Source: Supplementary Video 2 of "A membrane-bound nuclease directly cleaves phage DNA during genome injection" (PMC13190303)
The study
The authors study SNIPE, an E. coli anti-phage system from an earlier genetic screen with phage λ, and ask how it acts, using phage infection assays, mutants, microscopy and tracking of phage DNA.

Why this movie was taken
It follows phage genomes in live E. coli (MG1655 derivatives). The phage, λparS, carries a parS site; the cells make CFP-ParB, which gathers on parS, so a phage genome inside a cell can appear as a fluorescent spot. Phage (about 6 per cell) were adsorbed on ice for 30 min, then cells were put on an agarose pad and warmed to 37 °C on the microscope to trigger genome injection. Rows: empty vector (top), SNIPE (middle), SNIPE E414A, a substitution of a predicted catalytic residue in its nuclease domain (bottom). Columns: phase contrast, CFP, merge (CFP in cyan). One frame every 5 min, 0 to 150 min; clock at top right. Scale bar 3 µm.

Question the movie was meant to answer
Do CFP-ParB spots and the fate of the cells after λparS infection differ between the three strains, and if so how and when?

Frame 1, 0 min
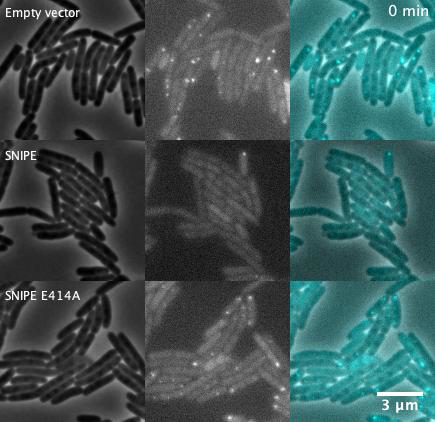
These E. coli carry λparS phage bound to their surface. In other work, λ docks on the outer-membrane porin LamB and threads its linear DNA through the envelope, helped at the inner membrane by the mannose transporter ManYZ (PMC6832061). The genome then circularises and is replicated for lysis or kept as a prophage. CFP-ParB, otherwise diffuse in the cytoplasm, loads onto parS and spreads along neighbouring DNA, so a spot reports a genome that has entered and still has an intact, accessible parS site. The experiment asks whether SNIPE prevents that state, and whether its predicted nuclease residue, E414, is needed.

Entry has apparently already begun at clock 0, probably during the warming and setup before the first image. Many empty-vector cells hold one or several ParB spots, and E414A cells also hold scattered spots, whereas SNIPE cells show almost uniform CFP-ParB, with one clear spot near a cell pole. This early difference fits genomes being blocked or cut very soon after entry, but one frame cannot separate those, nor exclude uneven adsorption or timing. Weak reporter is a poor explanation: diffuse CFP in SNIPE cells stands about as far above its background as in empty vector, and the background itself is lower. Nearly all cells are intact, phase-dark rods, so infection has not yet caused visible lysis.

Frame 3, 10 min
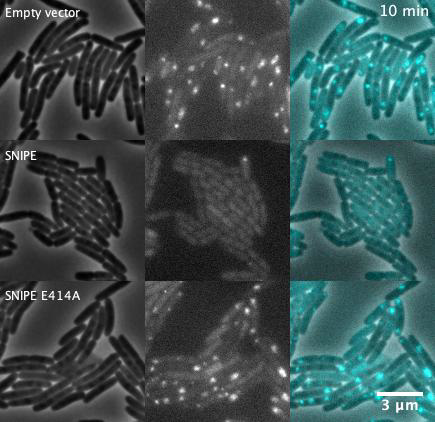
Phage genomes keep establishing in empty-vector and E414A cells, while SNIPE cells stay almost free of them. In both permissive strains, ParB spots become more numerous and brighter by 5 min, and several are larger by 10 min. New spots probably mark later arrivals or separating genome copies; brighter ones could reflect more ParB spreading around each parS or early λ replication, which this reporter cannot tell apart. Diffuse CFP-ParB falls modestly between spots in the permissive strains but hardly changes in SNIPE cells, so recruitment to phage DNA explains the drop better than bleaching.

E414A began with fewer conspicuous spots but now resembles empty vector, so a short delay in entry explains its early difference, but less readily the lasting lack of spots in SNIPE. This supports a need for E414 and probably DNA cleavage, unless the substitution also lowers SNIPE protein levels. One SNIPE cell retains a polar spot, faint at 5 min, so an occasional genome may escape. SNIPE cells otherwise elongate and separate at division sites, indicating that defence is not halting growth. No new lysis is evident in any strain.

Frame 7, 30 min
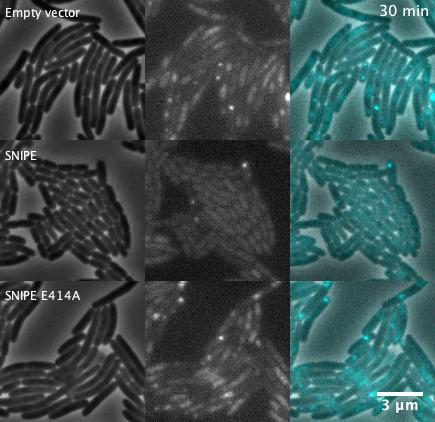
Phage DNA in empty-vector and E414A cells has probably moved from a few entered genomes to active replication. From about 15 min, discrete ParB spots give way to elongated, grainy patches along the cell interior, and by 30 min fewer sharp spots remain, roughly half the empty-vector peak. Losing spots here need not mean losing genomes. As λ copies multiply, a limited ParB pool would be shared among many parS sites. Bleaching could dim the signal but would not by itself spread it into patches.

These cells lengthen somewhat but divide little. λ's Kil peptide is known to block FtsZ assembly (PMC3961180), so phage gene expression may contribute. None clearly lyses.

SNIPE cells instead keep dividing, producing many short, tightly packed cells with diffuse ParB, so protection does not require host shutdown. Escape from it is rare but not absent. The polar spot persists and sharpens without spreading, two or three weaker spots appear elsewhere, and a few cells at the field's edge carry brighter, elongated ParB patches. These could be genomes that escaped, or in some cases ParB clusters or cells with more reporter. E414A's match to empty vector further supports a need for this residue.

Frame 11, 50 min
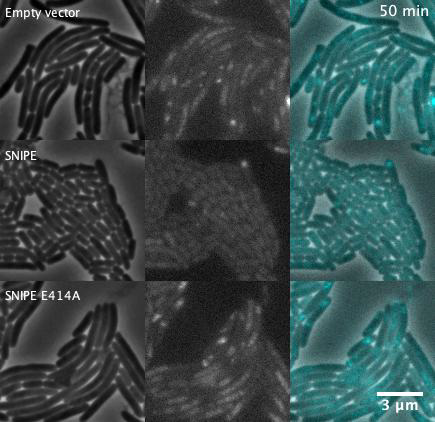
Lytic infection has begun to kill permissive cells. In E414A, a dark rod at the colony tip disappears between 40 and 45 min, leaving a faint haze, so it probably lysed. In empty vector, a group of neighbouring rods is intact at 45 min, but by 50 min part of it has collapsed into pale, granular remains with weak, scattered CFP. This abruptness fits λ's known lysis program, in which holin opens the inner membrane, endolysin cuts the peptidoglycan and spanins disrupt the outer membrane, leaving a pale ghost (PMC10865782). Most other infected cells remain intact with patchy ParB, so lysis is asynchronous; some could become lysogens.

SNIPE cells keep dividing and fill gaps in their colony, with no visible lysis. The polar ParB spot dims and blurs, and most of the faint spots fade. Genome loss, ParB dilution, bleaching or focus could explain this. A rod lying apart from the colony behaves differently: it gains a ParB spot at 35–40 min that brightens and stretches along the cell by 50 min, as in the permissive strains. It is probably an escape in which λ DNA is multiplying.

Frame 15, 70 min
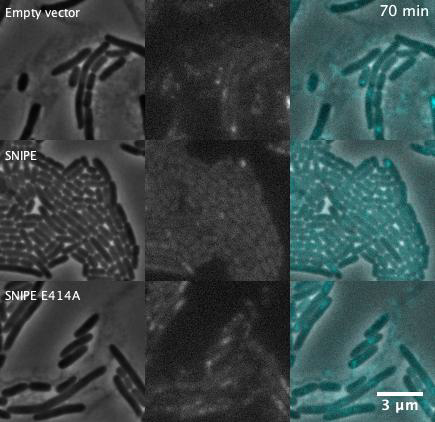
Lysis now sweeps through both permissive strains, as λ's program reaches its end in cell after cell. The empty-vector colony collapses first: much of it disappears between 50 and 60 min and fewer cells lyse afterwards, leaving hazy remains with faint CFP. E414A loses most of its tip cells by 55 min, then much of its lower bundle between 65 and 70 min. That lag in bulk lysis may reflect later entry, or residual activity or chance in one field. Holin triggers abruptly in each cell, so varied infection timing and phage dose would spread the deaths. Bursts probably release progeny, but virions are not visible here. Intact survivors, some with ParB spots, could be lysogens or still progressing toward lysis.

SNIPE cells show no clear lysis, and their colony keeps closing its central gap. The polar spot remains visible through 70 min. Two further ParB signals now arise in the colony: an isolated spot in a long rod in its interior from 50–55 min, and a spot at the tip of an oblique rod at the lower margin, which appears at 55 min and stretches into a patch by 70 min. These could be late-entering or newly arrived genomes that have escaped defence.

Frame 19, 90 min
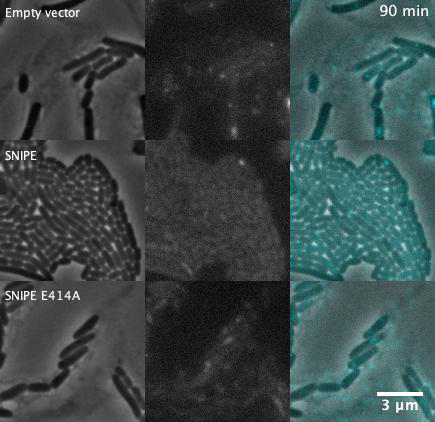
Lysis continues one cell at a time among the permissive survivors. In empty vector, a long curved rod vanishes between 75 and 80 min, and its neighbours then shift into the space. E414A loses its long lower and right-hand rods in the same interval, then the long rods at its other edge between 85 and 90 min, leaving debris. Those late E414A deaths suggest slower lysis timing or later infection rather than protection.

The remaining short cells barely lengthen, and some keep ParB spots. They could be lysogens or stalled infections, but are not visibly thriving.

In the SNIPE field, a suspected escape dies. The separate rod near the field edge, which had carried a bright ParB patch since 35–40 min, disappears between 80 and 85 min, leaving a faint ghost and CFP haze, so it probably lysed about 45 min after its spot formed. The colony's cells keep dividing into shorter cells, yet the colony expands little, so growth is probably slowing from crowding or nutrient limits, which could also restrain the other strains' survivors. The polar spot persists. The ParB patch in the rod at the lower margin also persists, in a cell that is still intact, so an established genome need not lyse its host quickly.

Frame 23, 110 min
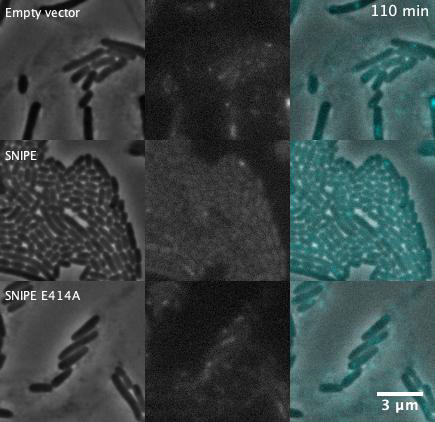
SNIPE protection looks strong but incomplete: two cells inside the packed colony are lost abruptly. A short one becomes a pale gap between 95 and 100 min, and a longer rod does so between 105 and 110 min. Their neighbours barely move, so lysis explains these cell-shaped spaces better than cells being pushed apart. The short cell had no obvious ParB spot, so a hidden genome, later infection or death unrelated to phage all remain possible. The gap left by the longer rod lies where the colony's isolated interior ParB spot had been clear since 50–55 min. That spot weakened to near background by 100–105 min, and CFP there drops sharply with the gap. This cell probably held an escaped λ genome, with the spot's fading fitting ParB shared among new copies.

The polar spot persists, dimmer, in an intact cell, so a lasting spot does not always predict lysis. The patch-bearing rod at the lower margin is also still intact.

In E414A, the end cell of the lower chain disappears between 90 and 95 min, probably another late lysis. The other survivors in both permissive strains, some with ParB spots, stay intact and hardly grow, which suggests stalled infection or slow growth as much as lysogeny. The SNIPE colony also scarcely expands, so local conditions may be limiting growth.

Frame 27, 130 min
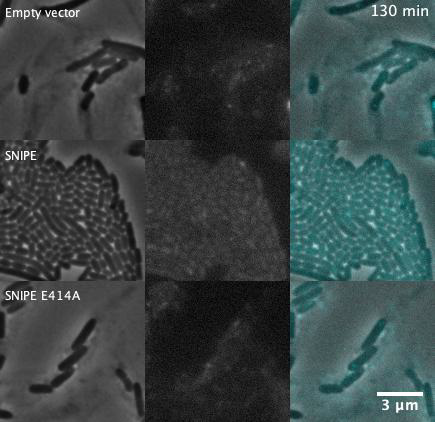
Late lysis is still killing permissive survivors, so some cells that looked like possible lysogens or stalled infections were not stably protected. In empty vector, the rod at the end of the chain, which carried a bright ParB spot, is gone by 115 min, the separate lower rod by 120 min, and a short cell of the cluster by 130 min. E414A loses the long rod of its right-hand pair by 115 min and a middle rod of its central stack by 120 min, after which the rods flanking the gap come together. Phage from the first bursts may have reinfected some of these cells. An hour has passed, and in the study's partly infected culture, undefended cells lyse in a second wave about an hour after the first. Noise in holin timing alone is too small, about 3 min in induced lysogens (PMC3166277), though slow-growing cells may simply be late.

SNIPE cells show no new clear loss. Neighbours largely fill the long gap by 115 min while the colony outline barely moves, suggesting they were pressed together and relaxed into the space left by a collapsed cell. The polar ParB spot persists, now faint, and its cell has not lysed. The ParB patch at the lower margin also persists in an intact rod.

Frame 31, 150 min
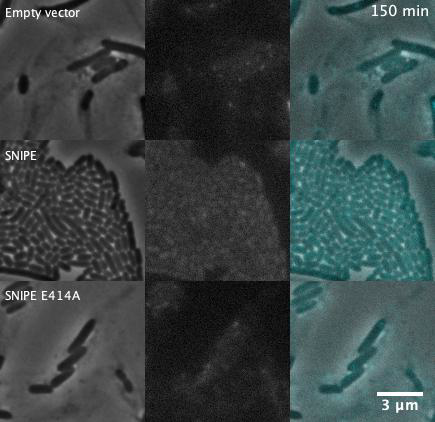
Permissive cells are still dying one at a time, two hours or more after warming. In empty vector, the short upper cell of the remaining pair bursts between 140 and 145 min, leaving pale debris, and a cell lying against the long upper rod is lost between 145 and 150 min, leaving a bright gap. E414A loses a rod at the field's edge by 135 min and the lower cell of its right-hand pair by 150 min. Delayed lysis or reinfection by released phage could explain these losses. Survivors, several with faint ParB spots, barely grow, so their fate stays unresolved.

In SNIPE, the suspected escape at the lower margin dies. The long curved rod whose tip had carried an elongated ParB patch since 55 min is gone by 135 min, its patch vanishes with it, and neighbouring cells shift outward around pale gaps. Lysis is the likely cause. The cell with the polar ParB spot remains intact, as do nearby cells with brighter, patchy CFP.

Overall, SNIPE cells show few ParB spots and their colony largely survives, while several of the cells that did gain persistent ParB signal lysed late. E414A resembles empty vector in genome establishment and lysis. This supports nuclease-dependent defence early in infection, although ParB spots do not show cleavage directly.

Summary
Λ injects its DNA into E. coli. If the genome survives, λ can replicate and lyse the host, and CFP-ParB marks intact, accessible parS. At 0–10 min, empty-vector and E414A cells gain ParB spots, so genomes have entered and persist, while SNIPE cells keep nearly uniform ParB. From 15 to 30 min, permissive cells lengthen with little division and spots give way to grainy patches, probably because replicating genomes share limited ParB. Lysis begins at 40–50 min; much of the empty-vector group collapses by 60 min and much of E414A's bundle by 70 min, with single deaths continuing to 150 min. Remaining survivors barely grow. SNIPE cells keep dividing and pack the field, though expansion slows after about 60 min. A few SNIPE cells are lost between 80 and 135 min, most of them cells that had gained a ParB signal. SNIPE therefore acts before λ visibly establishes, without halting host growth, and needs E414, probably for DNA cleavage.

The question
Yes, both spots and fate differ, and the movie answers this clearly for these fields. At 0–10 min, spots are common in empty vector (about 20 to 30 bright ones), increasing in E414A (about 13 to 33), and one or two in SNIPE. At 30 min, the permissive strains show patchy ParB while SNIPE stays mostly diffuse. By 70 min, both permissive groups are heavily lysed and SNIPE's colony is largely intact; 110 and 150 min confirm this. E414A resembles empty vector, with somewhat later bulk lysis. The mechanism is answered only partly: missing spots could mean blocked entry or cleavage, E414A protein level is unknown, and each strain has one field. A weak reporter is unlikely, since SNIPE cells have similar diffuse CFP. In the study's prophage-induction movie, SNIPE lysogens form bright ParB patches and lyse like empty vector, so SNIPE does not stop λ DNA already inside the cell; this points to incoming DNA as the target.

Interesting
1. One SNIPE cell's polar ParB spot lasts from 0 to 150 min, brightening to 30 min and later fading, without lysis. It could be a non-replicating escaped genome, a prophage or a ParB cluster. Confidence: high that it persists, low on its identity. Test: λ lacking parS, uninfected controls and a second DNA label.

2. Rare SNIPE cells seem to escape defence and lyse late. A separate rod gains a ParB patch at 35–40 min and vanishes at 80–85 min; an interior rod site has a spot from 50–55 min and empties at 105–110 min; a marginal rod has a patch from 55 min and is lost at 130–135 min. One short cell lost at 95–100 min had no visible spot. Late-entering genomes or reinfection could explain the late starts. Confidence: moderate to high for lysis, moderate for escape as its cause. Test: a lysis-gene reporter, a death dye, uninfected SNIPE controls and sequencing of escape phage.

3. Permissive cells die over more than 100 min, far wider than the 3 min spread of lysis in induced lysogens (PMC3166277). Reinfection fits, because undefended cells in the study's partly infected movie lyse in two waves about an hour apart; slow infection or uneven phage dose may add to it, and lasting survivors may be lysogens. Confidence: high for the spread, moderate for reinfection. Test: labelled virions to count initial phage, antiserum against released phage, and a CI reporter for lysogeny.

